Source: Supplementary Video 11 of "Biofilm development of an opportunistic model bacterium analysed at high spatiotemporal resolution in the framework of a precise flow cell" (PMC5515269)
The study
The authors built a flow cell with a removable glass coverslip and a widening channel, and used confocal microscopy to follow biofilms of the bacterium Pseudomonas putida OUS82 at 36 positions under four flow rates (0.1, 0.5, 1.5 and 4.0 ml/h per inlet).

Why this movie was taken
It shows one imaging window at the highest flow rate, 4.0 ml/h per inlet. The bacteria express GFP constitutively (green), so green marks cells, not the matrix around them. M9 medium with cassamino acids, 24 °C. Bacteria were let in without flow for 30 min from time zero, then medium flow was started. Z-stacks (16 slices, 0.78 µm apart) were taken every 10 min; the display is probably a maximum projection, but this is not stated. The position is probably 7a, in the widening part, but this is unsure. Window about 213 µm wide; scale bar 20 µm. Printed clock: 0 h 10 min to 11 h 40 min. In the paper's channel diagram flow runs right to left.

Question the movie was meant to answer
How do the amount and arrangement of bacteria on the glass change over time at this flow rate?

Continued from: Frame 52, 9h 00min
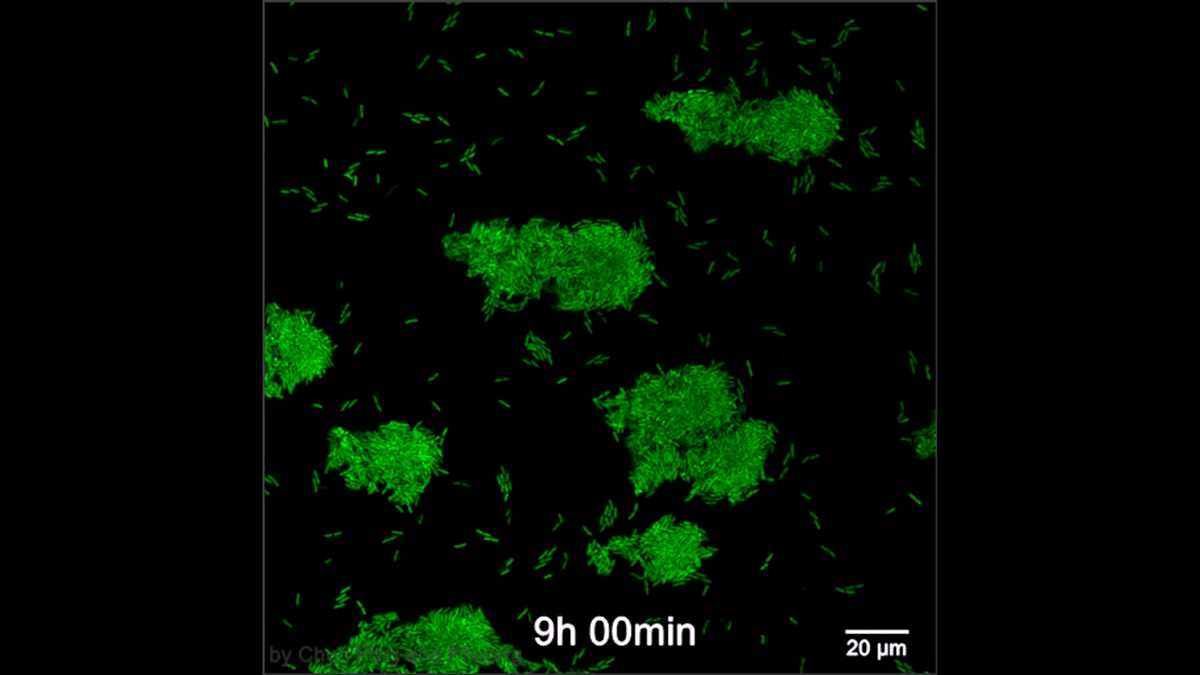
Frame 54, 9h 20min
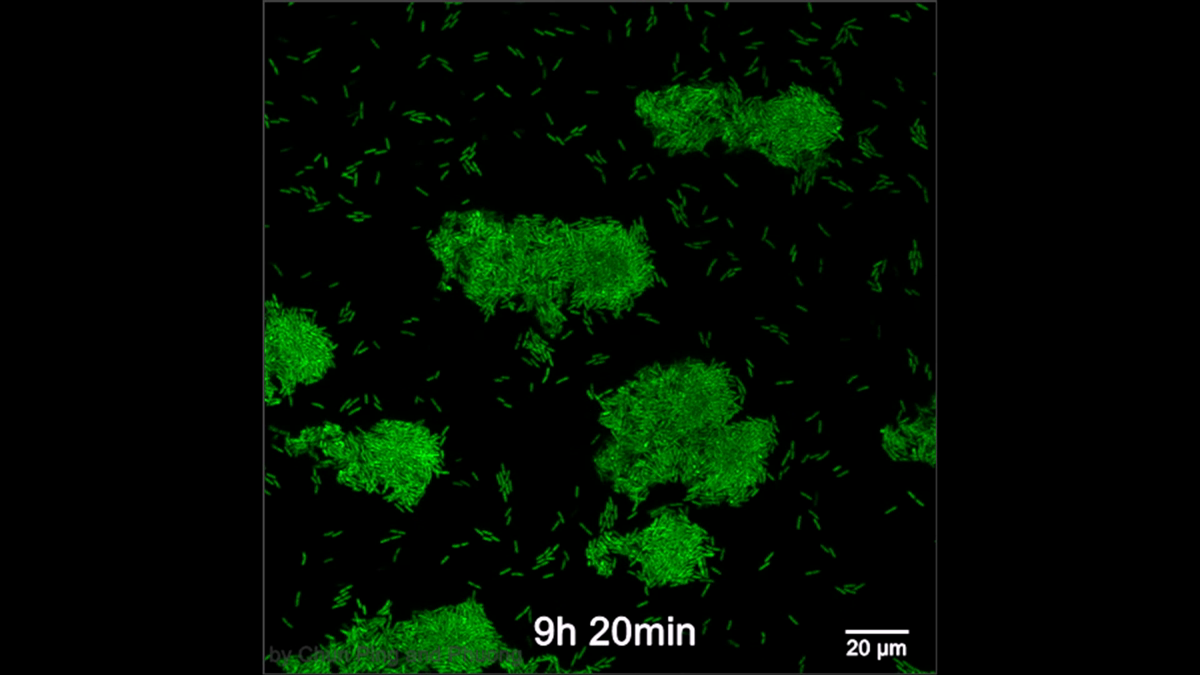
The colonies keep extending downstream, but two now also push sideways, so shear alone does not explain their lobes. Between 9h 10min and 9h 20min, the central colony puts out a knob several micrometres long toward the settlers below it, and the top colony's core sends loose cells toward a group beneath it. Growth pressure, collapse of stacked cells, local eddies or motility could each contribute.

On the left sides, the lower-left colony's thin, gappy tail lengthens about 13 µm and the right-hand pair's lower lobe about 12 µm, filling the notch between lobes. The mass entering at the right edge advances about 9 µm by 9h 10min, then mostly thickens, again a burst followed by filling in. Beneath the central tip, a faint patch at 9h 10min is dense tail ten minutes later, perhaps loosely held cells settling or being packed in.

The tail cluster below the right-hand pair barely advances, so it is probably anchored to the glass. Settlers keep accumulating and pairing.

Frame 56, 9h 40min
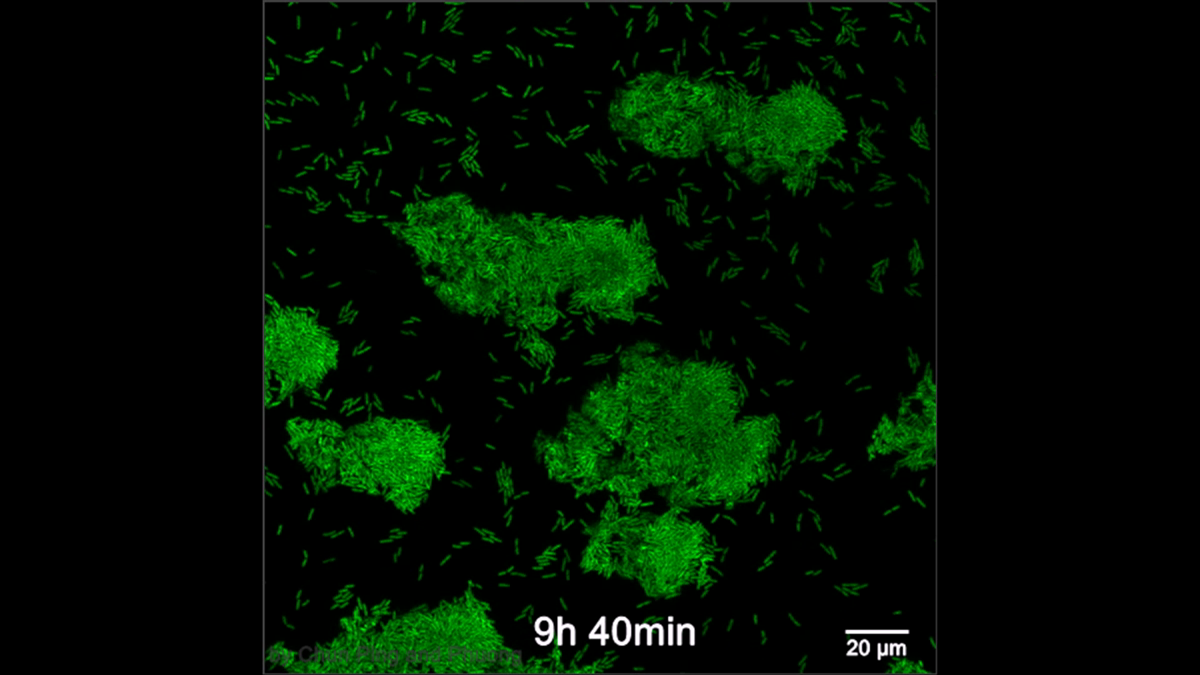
The downstream spread is now strongest in the right-hand pair, whose loose lobe advances about 18 µm in 20 minutes. It gains roughly 9 µm in each ten-minute step, so this is sustained movement rather than one burst, and too fast for division alone. A hollow opens behind the moving front, suggesting that cells there are being displaced together faster than growth fills in. A dim, blurred fringe at 9h 30min largely holds distinct rods by 9h 40min, as under the central tip earlier; loosely held cells probably overhang or sway before packing down.

The central tip instead gains most of its roughly 13 µm after 9h 30min. The lower-left tail does not advance, and its thin end shortens slightly as the rest thickens. Below the right-hand pair, the anchored cluster moves only about 2 µm while its neck fills in, and this colony now appears bridged to the pair. The central knob meets a settler group that keeps its place, so mergers are joining daughters of different founders.

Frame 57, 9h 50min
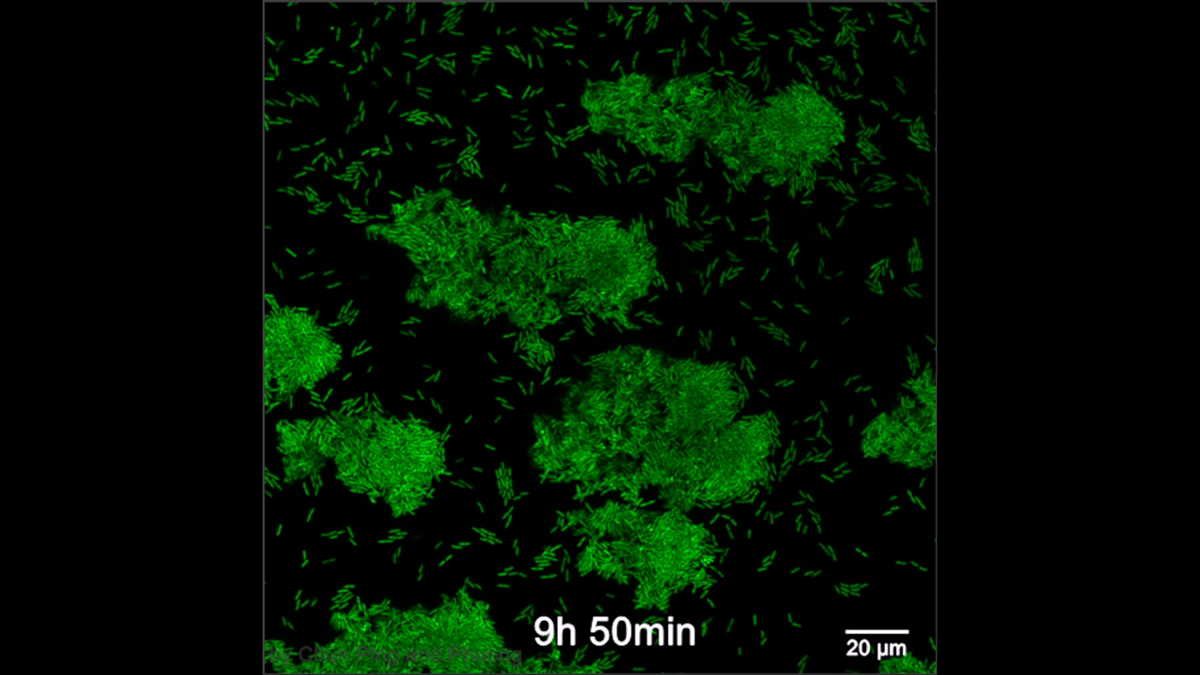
The biofilm's leading front keeps changing colony: the top lobe now extends fastest, about 9 µm in ten minutes, while the right-hand pair slows to about 2 µm and packs cells into its hollow. Local adhesion and cohesion probably set when each colony yields, since all should feel similar flow.

The top lobe loses its rounded outline and opens gaps as its tip moves, while the core's right edge holds. This fits loosely held biomass being stretched or rearranged, not just growth. The central colony's tip and lower-left lobe advance roughly 5 to 6 µm, and dark gaps open between this loose half and the denser core. These gaps could mean dragging, loss of overlying cells or rearrangement; no fragment is seen to detach.

The lower-left tail regains about 3 µm, so its stall was a pause. Settler groups beside the moving fronts mostly keep their places and angles, again suggesting that glass contact holds better than contact between cells.

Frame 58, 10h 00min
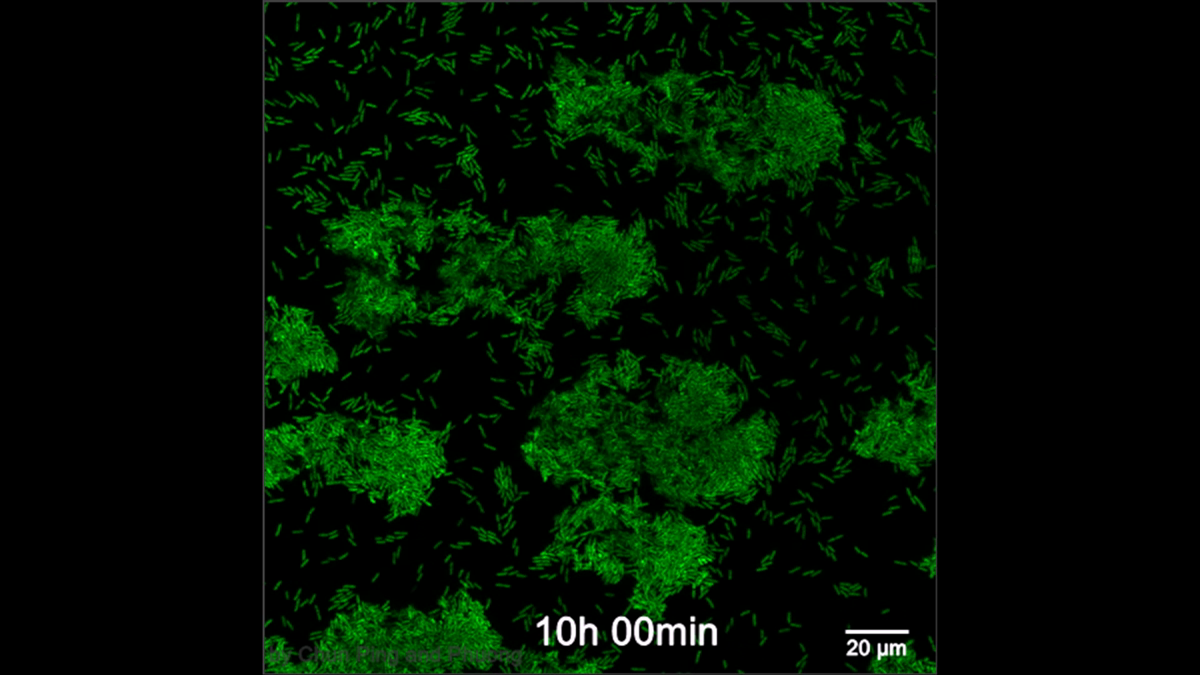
The biofilm is now being pulled apart as well as growing: in the central colony, loose biomass slides away from its core. The upper lobe advances about 14 µm and the lower one about 23 µm in ten minutes, while the core's right edge stays put. A hollow opens behind them where cells were dense, so last frame's gaps now look mainly like displacement under flow, although some cells may also have been lost. A few rods remain on the bared glass, probably a firmly attached bottom layer left behind as less anchored neighbours and overlying cells were carried off.

The top colony advances about 11 µm while gaps widen across its middle, so both lobes are yielding together. Cohesion may be weakening, perhaps through matrix loosening or falling cyclic-di-GMP, which promotes LapA release in other work; growing drag on larger colonies could suffice. Thinning also reaches the far-left colony, whose packing loosens and upstream edge slightly recedes, and the right-hand pair, where gaps separate its upper core. Most settlers still hold.

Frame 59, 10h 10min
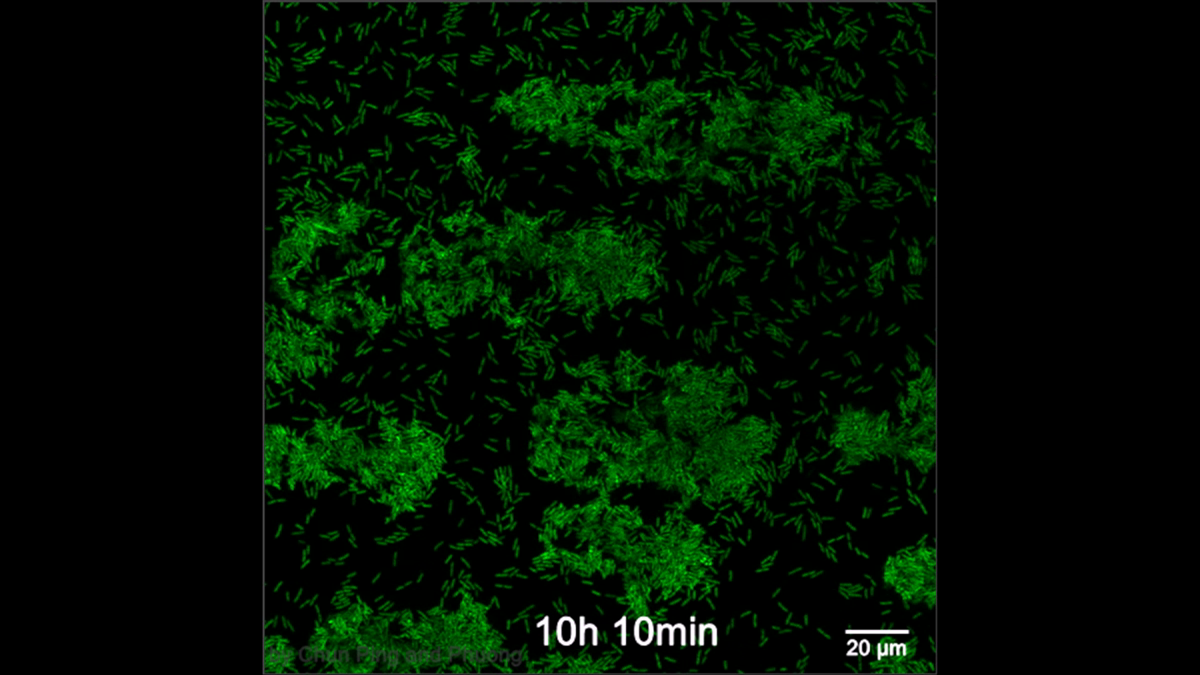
The biofilm is now breaking up faster, with loosely held biomass travelling downstream while glass-bound cells stay behind. The central colony's two front lobes advance another 16 to 18 µm and reach the far-left colony. A second loose mass follows by about 11 µm, leaving only scattered rods between them; these probably belong to the firmly attached bottom layer. The top colony's tip moves about 17 µm, and now its once compact core loosens into distinct rods and gaps, so weakening is no longer confined to its tail.

The right-hand pair behaves differently: it opens hollows, yet its downstream edge recedes by 2 to 3 µm. With no matching advance, cells have probably been shed from it, although their departure falls between images. Loosening in several colonies at once fits a shared trigger, perhaps falling cyclic-di-GMP and LapA release, but drag on thick biomass remains possible. Meanwhile, a dense cluster extends about 16 µm in from the right edge, so upstream colonies are probably sliding too. About 96% of the settlers followed still hold their sites.

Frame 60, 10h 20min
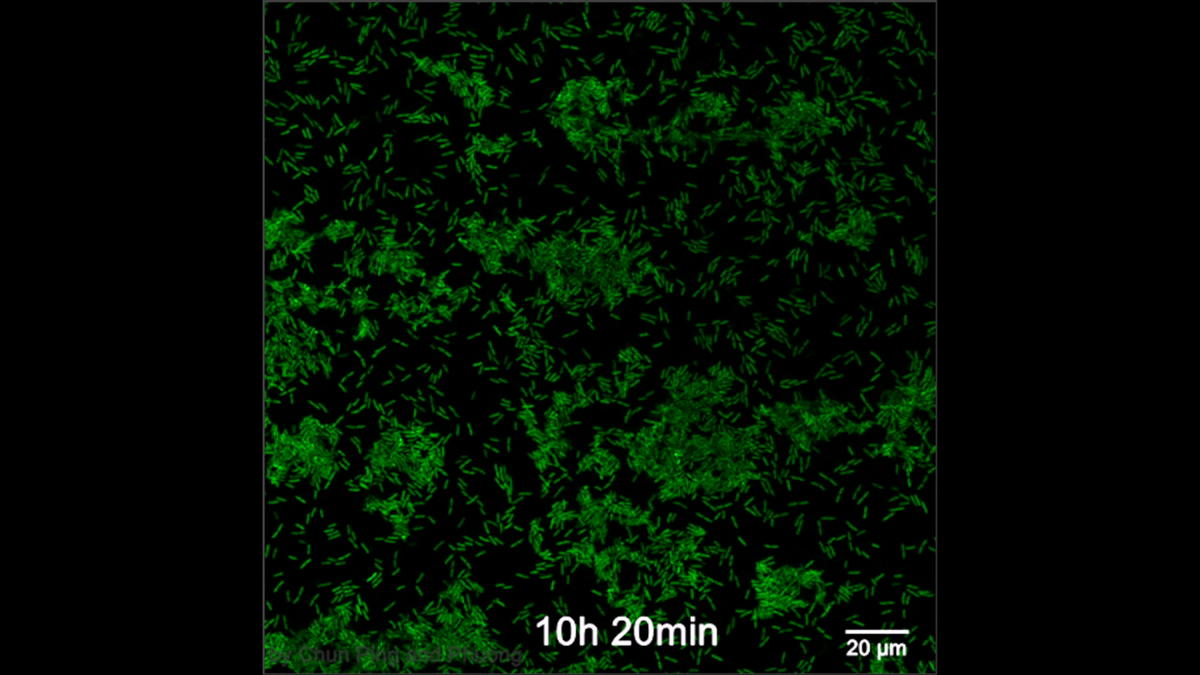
The colonies are now fragmenting, and the settlers around them begin to leave in the same ten minutes. Until 10h 10min nearly every established rod outside the colonies kept its site; now about one site in five stands empty and other rods have turned. The loss is scattered across the window and no rarer well away from dense biomass, so sliding clumps cannot easily explain it alone. Release of the LapA grip in many cells at once would.

The top colony has broken into separate clusters: its foremost material lies about 26 µm further on, while a thin strand of cells roughly 50 µm long links a middle cluster to the remaining core. Such a strand suggests stretchy matrix under tension, though GFP cannot show it. One compact cluster at the lower right has apparently moved about 40 µm without falling apart, so cohesion within clumps can outlast their grip on glass. Another clump appears upstream of the central colony where few cells lay before.

The second mass behind the central front and the colony below the right-hand pair thin into distinct rods, probably their firmly attached bottom layer. Dense biomass in this window is therefore falling.

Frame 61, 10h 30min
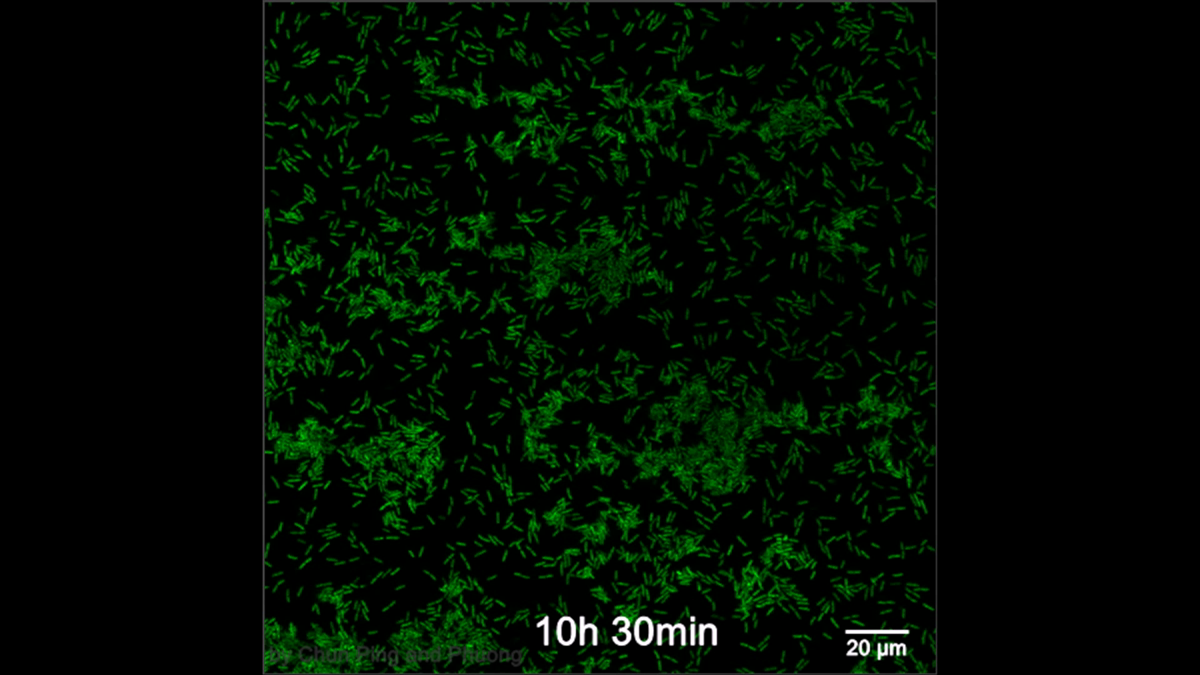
The biofilm is now losing its thick biomass from the glass, as clumps thin or disappear faster than new ones arrive. The top colony's dense middle cluster is gone, leaving open, ragged groups, and the strand tying it to the core has broken into segments; the core shrinks to a compact remnant. The right-hand pair and central colony hollow out too, and dense patches at the upper left edge largely vanish, most likely carried downstream out of the window, although one clump beside the lower-left colony persists.

The travelling clump at the lower right loosens into two open groups, some of which may be settlers exposed as it left. Cell-to-cell cohesion now seems to be failing along with grip, which fits matrix loosening or LapA release, though repeated stretching by flow could do the same.

Single cells outside the clumps look as numerous as before, but they are turning over: about another fifth of established rods have left their sites in ten minutes, and others have shifted. Rods uncovered by thinning colonies, or shed by them and resettled, probably replace those lost. Release is thus widespread but still incomplete.

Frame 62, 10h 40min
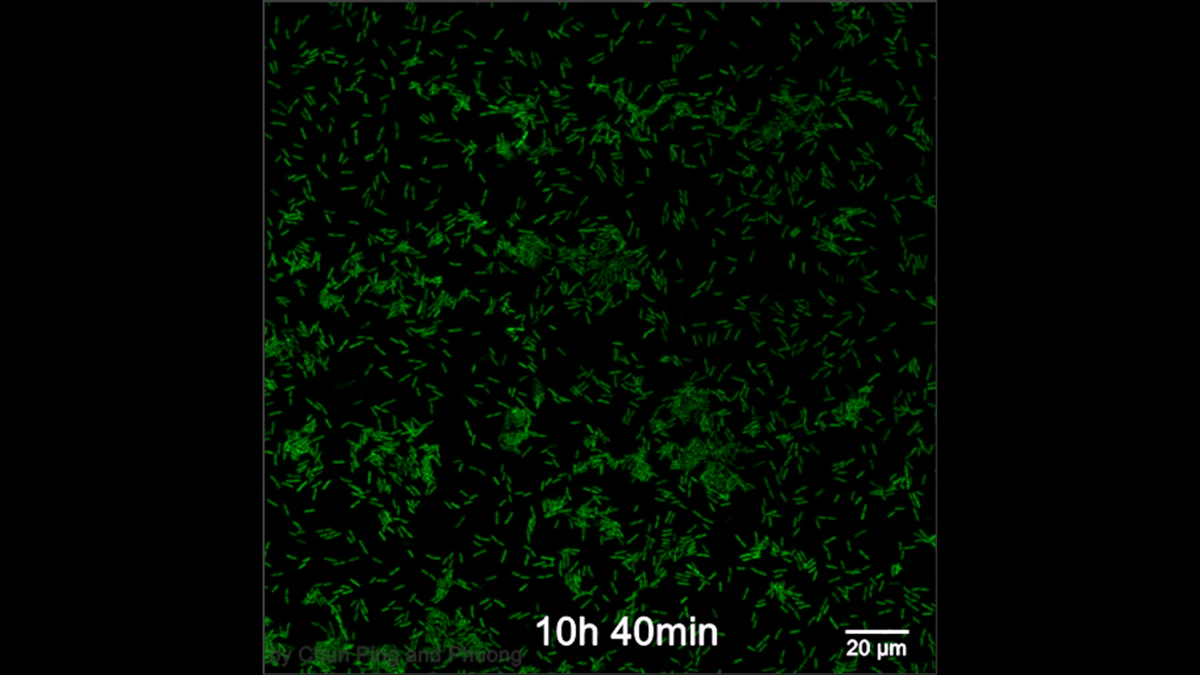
The biofilm's breakdown now reaches its oldest cores, which had outlasted their tails. The top colony's compact remnant opens into separate rods with only a small dense patch left. The right-hand pair, still one broad mass at 10h 30min, splits into several islands as its upstream arm largely disappears. Little matching dense biomass appears downstream, so most of the lost cells have probably washed out of the window, though their departure falls between images.

Cohesion is not failing everywhere, as I implied last time. The open, curved group left of the right-hand pair is replaced by a tight clump about 9 µm further downstream, and a similar clump forms beside the thinning central core. Matrix-bound cells may be peeling and folding up under flow, although arriving clumps could look the same.

Low-lying settlers keep leaving alongside the cores: about a quarter of established rods vacate their sites in these ten minutes, and of those in place by 9h 40min the sites of about two in five are now empty. Thick and thin parts of the biofilm are thus being lost together, which drag on raised cells alone does not explain and a common loosening of LapA-mediated grip would.

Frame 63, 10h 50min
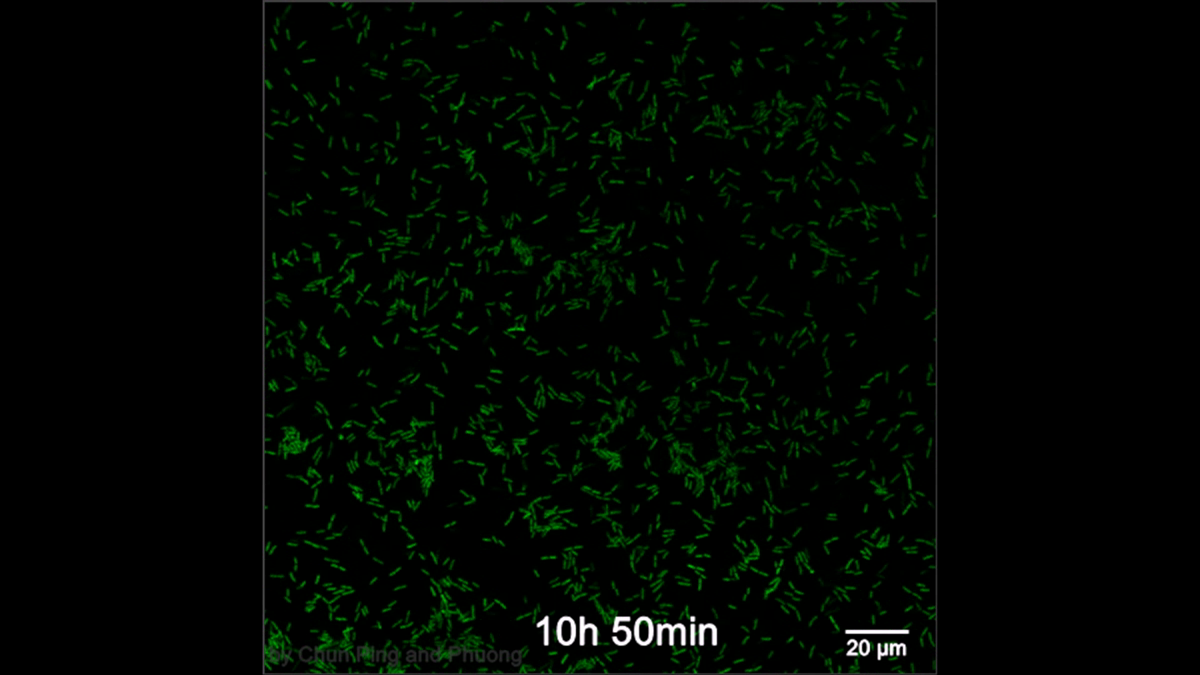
The collapse peaks, leaving the biofilm as a sparse, mostly single-layered scatter of cells. The dense islands of the right-hand pair thin to open groups of distinct rods, the top colony's last patch does the same, and the tight clump to the pair's left is gone, as is most of the clump beside the central core. These clumps were therefore short-lived, however they formed.

Single cells now leave fastest: almost half the sites of rods that had held through the previous two images stand empty, in every part of the window. Few settlers present at 9h 40min can still be in place. With medium flow set constant, such widespread loss of low-lying cells, at the same rate near and far from dense biomass, favours active release, probably falling cyclic-di-GMP and LapG cutting LapA; in other work, starvation triggers this in *P. putida* (PMC5741744). Passing clumps could still scrape some cells off between images. Release is incomplete, as two small clusters on the left keep their places. Rods that remain still point in varied directions.

